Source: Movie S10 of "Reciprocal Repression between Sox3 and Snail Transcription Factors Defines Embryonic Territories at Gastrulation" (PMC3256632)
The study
The authors electroporate cultured chick embryos to raise or block the transcription factors Snail2 and Sox3 in the epiblast, the outer epithelial layer, and test what this does to gene expression and to cell behaviour near the primitive streak, the midline structure where cells can leave the epiblast and move inside.

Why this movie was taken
It is the manual-tracking version (ImageJ) of Movie S9. A stage HH2 embryo was electroporated on the left side of the epiblast with GFP plus a dominant-negative form of Sox3 (DN-Sox3), which blocks Sox3 function. Confocal time-lapse began 6 h after electroporation, at HH3+, with one image every 10 min for 8 h. Only tracks are drawn, on black: each coloured dot is the current position of one tracked cell, and the line is its path so far. Colours only tell cells apart. The embryo, streak and midline are not drawn; orientation is not labelled and no scale or clock is given.

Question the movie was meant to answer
How do individual epiblast cells with Sox3 function blocked move over time in the region of the primitive streak?

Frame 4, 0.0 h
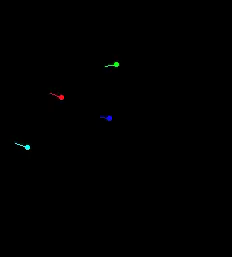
The epiblast at this stage is a single-layered epithelium whose cells are held together by E-cadherin junctions and rest on a basement membrane. In chick embryos, lateral epiblast cells normally travel as a sheet toward the primitive streak. There, cells that switch on Snail2 lose epithelial character, leave through a degraded basement membrane and form mesoderm and endoderm, while Sox3 marks ectoderm, and cells that keep expressing it cannot ingress (PMC7511600). The experiment blocks Sox3 in left-side cells and asks whether losing this "stay" factor changes where and how they move.

Four widely spaced DN-Sox3 cells are followed here, and all are already moving: each has a short path behind it, of similar length and almost parallel to the others. Such agreement between cells that are not neighbours means that something shared carries them. The companion GFP movie (Movie S9) has the same frame and shows the labelled tissue ending at a straight medial edge, presumably the midline, so the common heading is medial. That edge shifts the same way, so part of the movement is probably drift of the whole embryo and only the rest is convergence. At this point nothing distinguishes these cells from normally converging epiblast, and position alone cannot reveal whether any has left the epithelium.

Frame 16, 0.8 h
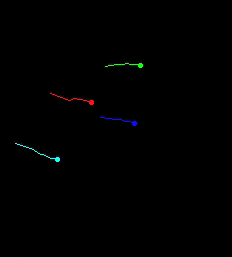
The DN-Sox3 cells keep travelling toward the midline as part of one coherent movement, so blocking Sox3 has not stopped them or scattered them. All four advance steadily with no reversals, and the one small kink, in the second-rearmost cell, lasts a single step before it resumes its course, too little to call independent migration.

The motion is not uniform, though. The two trailing cells cover roughly a quarter more distance than the two leading ones and are closing on them, while the outermost tracks fan slightly apart across the direction of travel. In Movie S9 the medial edge of the labelled tissue shifts the same way by about half of the leaders' advance. Embryo drift therefore probably supplies about half of their apparent speed, but it cannot produce the differences between cells. Those fit a sheet narrowing toward the midline, with the far tissue closing on the near tissue, and probably lengthening along it. In normal chick epiblast, cell intercalation and ingression at the streak contribute to this. Four cells make this tentative, and nothing here shows whether any has left the epithelium.

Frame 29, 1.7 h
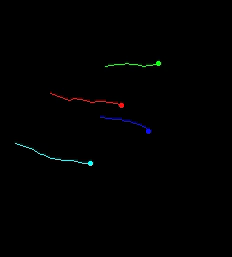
The DN-Sox3 cells now separate into two behaviours because the leaders are arriving beside the midline while the trailing pair is still converging. The trailing cells keep a nearly steady pace and cover almost twice the leaders' distance, so the spacing along the direction of travel keeps shrinking. The leader nearer the middle of the group changes most: its forward steps dwindle and its path bends progressively toward the side of the rearmost cell, while the other leader veers slightly the opposite way.

Movie S9 places both leaders close to the medial edge of the labelled tissue by 1.7 h: one within about a marker's width of it, the middle cell about three widths away. Because that edge is still shifting with them, the leaders' real gain on the midline is less than half of what the paths suggest, and the middle cell stops gaining after about 1.5 h. It is probably already within or beside the streak. It could be turning into flow along the axis, crawling independently, or beginning to ingress, which would shorten its path in projection. Its GFP also becomes hard to pick out from its neighbours at about 1.5 h, as it would on leaving the focal plane, though a crowded field could do the same.

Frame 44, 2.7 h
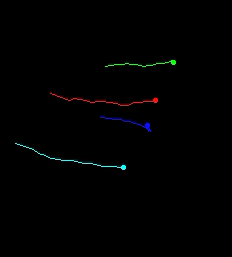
The DN-Sox3 cell in the middle of the group has uncoupled from the epithelial flow and is already moving away from the midline. On the track plot it hovers, jittering by little more than its own marker's width and ending slightly behind where it began. In Movie S9, however, the labelled tissue and its medial edge keep shifting forward over this hour, so the cell's distance from the edge almost doubles, from about three to more than five marker widths. The apparent stall is an outward movement largely cancelled by the shift of the field. Its two former followers keep advancing, and between 2.3 and 2.5 h the nearer one draws level and passes it.

The surrounding sheet still moves medially in Movie S9, so a stagnant patch of epithelium cannot explain this, and the medial edge is straight and nearly parallel to the axis, so an oblique streak does not either. The cell has probably ingressed and begun to crawl outward beneath the incoming epiblast, though its depth is not shown. The other leader slows and barely moves in the final step because it has reached the edge itself, staying within about a marker's width of it.

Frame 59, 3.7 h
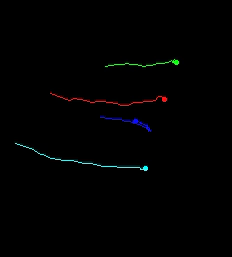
The DN-Sox3 cell in the middle now retreats openly. It runs back almost parallel to its outward path, giving up more than a quarter of its advance, while the cells on either side still make net forward progress. The rearmost cell moves fastest and overtakes it near 3.5 h; the other follower jogs sideways, then almost stops.

Opposite motion between flanking cells is hard to explain within one continuous epithelium. In Movie S9 the shift of the medial edge fades to almost nothing by about 3 h, which is why the retreat becomes visible on the plot, and the labelled sheet around the cell is still moving medially. The retreating cell has probably entered a deeper layer: in normal chick embryos, ingressed mesendoderm cells crawl away from the streak beneath the incoming epiblast. Its turning point lies short of where its neighbours have now reached, partly because the midline was still shifting when it turned. Ingression before the streak therefore does not follow; GFP-only control cells (Movie S2) also turn back at very different distances from the drawn midline. Depth is still unseen, and a tracking error remains possible.

The remaining leader barely advances because it stays at the midline edge, and in Movie S9 it is still a bright cell there, so it has probably not yet ingressed.

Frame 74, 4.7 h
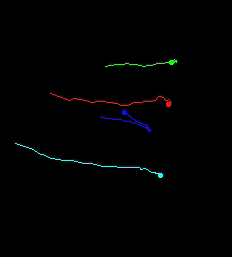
The DN-Sox3 cell in the middle keeps migrating outward and has now given up about half its advance. Its return path slants away from its outward one, toward the track of the nearer follower, so it is not simply springing back. This directed movement, almost as fast as the rearmost cell's continued advance the opposite way, fits a cell crawling beneath the incoming epiblast, though depth remains unseen.

The other two cells reach their limits. The nearer follower creeps forward until about 4.3 h, then turns sideways and slightly back, having come within one to two marker widths of the medial edge seen in Movie S9. The remaining leader, held at that edge since about 2 h, slips back about one marker width by 4.7 h. Its GFP signal, until now among the brightest in its area, starts to fall. It may be beginning to ingress, but it is too early to tell.

The rearmost cell has now passed the level where the middle cell turned and is about three marker widths from the edge. That does not show that the middle cell left before the streak: the midline lay less far forward when it turned, at a distance from the edge similar to the rearmost cell's now.

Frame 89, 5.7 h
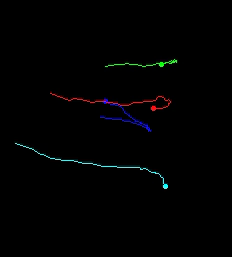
Three of the four DN-Sox3 cells now migrate outward, so reversal is no longer peculiar to the middle cell. The nearer follower rounds a smooth loop and heads back on a new line, while the remaining leader steadily backs along its old path. In Movie S9 the labelled sheet around them still creeps toward the midline, so tissue recoil does not explain the reversals. The leader also loses most of its GFP brightness between 4.7 and 5.0 h, just as it leaves the midline edge, as expected of a cell dropping out of the focal plane, although the tracker may also have lost it there. Both cells probably ingressed and are crawling away beneath the epiblast. The middle cell has undone about nine-tenths of its advance, crosses the follower's old route, and enters ground that the bright labelled sheet has left, where only scattered dim cells remain.

The rearmost cell instead turns almost at right angles after about 5.0 h, away from the others, barely gaining forward ground. It stays bright, and the sheet beside the midline moves the same way at a similar speed, so it is probably being carried along the streak's axis within the epithelium. Its course also rules out simple embryo drift.

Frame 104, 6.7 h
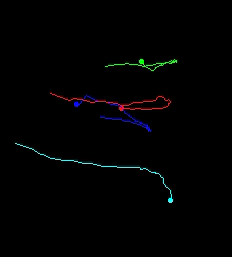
The three outward-moving DN-Sox3 cells now behave as individual migrants. The middle cell passes the level of its starting point by about 5.8 h and ends beyond it by roughly half its original advance, more than springing back would produce. The nearer follower retreats along an almost straight line, giving up about two-fifths of its advance. The remaining leader slows from 5.8 to 6.3 h, then speeds up and swerves away from the group, while the middle cell pauses and abruptly sidesteps the other way, though that single jump could be a tracking slip. Such unlinked headings fit mesenchymal cells crawling beneath the epiblast, probably after ingression. In Movie S9 all three are now dim or lost among their neighbours, the follower from about 5.8 h, which fits cells below the focal plane but also makes their paths less certain.

The rearmost cell creeps, then accelerates after 6.3 h at right angles to its original course. In Movie S9 it remains a bright cell within about a marker's width of the medial edge, and the labelled sheet there speeds up in the same direction. It is therefore probably carried by axial flow of the epiblast beside the midline.

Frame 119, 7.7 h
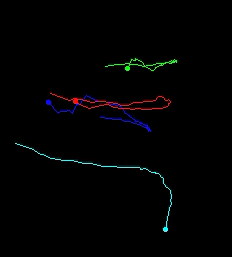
The DN-Sox3 cells remain split between outward dispersal and travel along the midline edge. The nearer follower is now fastest, retreating faster than it came in until it slows after 7.5 h; it has given up about four-fifths of its advance. The middle cell zigzags, creeps from 7.1 to 7.5 h, then speeds up, ending beyond its starting point by about its whole original advance. The remaining leader veers away from the group, hesitates, then swings back, having undone roughly two-thirds of its advance. Their unsynchronised pauses and turns again suggest individual mesenchymal crawling. The middle cell's continued zigzagging makes its earlier sidestep less likely to be a tracking slip.

The rearmost cell runs steadily at right angles to its approach, drifting only slightly outward. In Movie S9 it stays bright at the medial edge and keeps roughly the pace of the sheet around it, so it probably still belongs to the epithelium and is carried along the axis. GFP-only control cells (Movie S2) show the same split: three turn back outward and one runs along the drawn midline. Neither behaviour can therefore be credited to Sox3 loss from these tracks.

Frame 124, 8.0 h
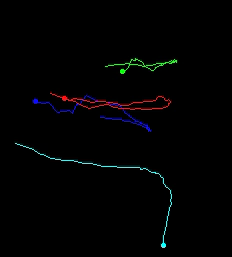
The DN-Sox3 cells finish the recording still moving in two directions, with no new reversals. The middle cell and the nearer follower migrate outward almost in parallel at similar speeds, ending about 1.3 times its original advance beyond its start and with about nine-tenths of its advance undone, respectively. The leader also heads outward, but at about half their pace and slanting back toward the group. The outermost pair may therefore share guidance or belong to one loose mesenchymal stream, so individual crawling need not mean full independence.

The rearmost cell moves fast and is still accelerating, running almost at right angles to its approach along the medial edge seen in Movie S9. In its last two steps it outpaces the surrounding sheet by up to about twofold, so it may be adding movement of its own to the axial flow, or the flow may be quicker right at the midline. It shows no outward migration comparable to the others.

Overall, these cells approached the midline together, then separated: three probably ingressed and dispersed, while the fourth probably stayed in the epithelium. Single control cells (Movie S2) trace similar paths, so any effect of Sox3 loss must be sought in how many cells ingress rather than in the shape of these tracks.

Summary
In the chick gastrula, epiblast cells normally converge as a sheet toward the streak, where Snail2-expressing cells ingress and crawl outward as mesenchyme, while Sox3 marks cells that stay. Here four Sox3-blocked cells first travelled together toward the midline on nearly parallel paths (0–1.7 h). The companion GFP movie (S9) shows the midline edge of the labelled tissue shifting the same way until about 3 h, so roughly half of the leaders' early movement was probably embryo drift and the rest convergence.

They then uncoupled one by one. The middle cell came closest to the midline edge at about 1.5–1.7 h and moved away from it from then on; its apparent stall until 2.7 h was an outward movement masked by the drift. The leader reached the edge at about 2 h, stayed there until about 4.7 h, then lost most of its brightness and moved outward. The nearer follower turned at about 4.3 h. By 8.0 h the middle cell lay 1.3 times its original advance beyond its start, the follower had undone about nine-tenths of its advance and the leader about three-quarters. These three probably ingressed and migrated beneath the epiblast, since the sheet above them kept moving medially. The rearmost cell turned nearly at right angles after 5.0 h and ran along the midline edge, still bright and mostly at the pace of the sheet, so it probably remained epithelial.

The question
The movie answers this in part. Cells with Sox3 function blocked converge on the midline, then three reverse and disperse outward while one runs along the axis (4.7, 6.7 and 8.0 h). Blocking Sox3 therefore prevents neither convergence nor, probably, ingression and outward migration. The middle cell's early turn does not show exit before the streak: measured from the midline edge it turned only about three marker widths away, and GFP-only control cells (Movie S2) also turn at widely different distances. Those controls show the same pattern, three reversing and one running along the midline, whereas the four tracked cells overexpressing Sox3 (Movie S6) all end up running along the axis. The DN-Sox3 tracks thus resemble controls, and four cells cannot show the massive ingression that the authors report for Movie S9. Depth is not recorded in any track.

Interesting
First, the middle cell and the follower went outward along neighbouring corridors, and the follower ended close to its own incoming route. They may share a guidance cue, such as repulsion by streak FGF8, proposed for chick mesoderm (PMC3394114), or belong to one cell stream. Confidence is low with two cells. Inhibiting FGF signalling while tracking many cells in depth would test this.

Second, the leader waited at the midline edge for more than two hours before dimming and leaving, whereas the middle cell and the follower turned back soon after arriving. The wait could reflect the time needed to lose epithelial contacts and pass the basement membrane, or a late switch to Snail2. I am fairly sure of the wait, not of its cause. Live imaging of membrane-labelled cells in three dimensions, with a Snail2 reporter, would test it.

Third, the rearmost cell kept pace with the sheet's axial flow, then outpaced it in the last two steps. It may have been carried by faster flow at the midline itself, or begun to move on its own. Confidence is low, as this rests on two steps. Tracking it against its immediate neighbours for longer, with depth recorded, would separate these.

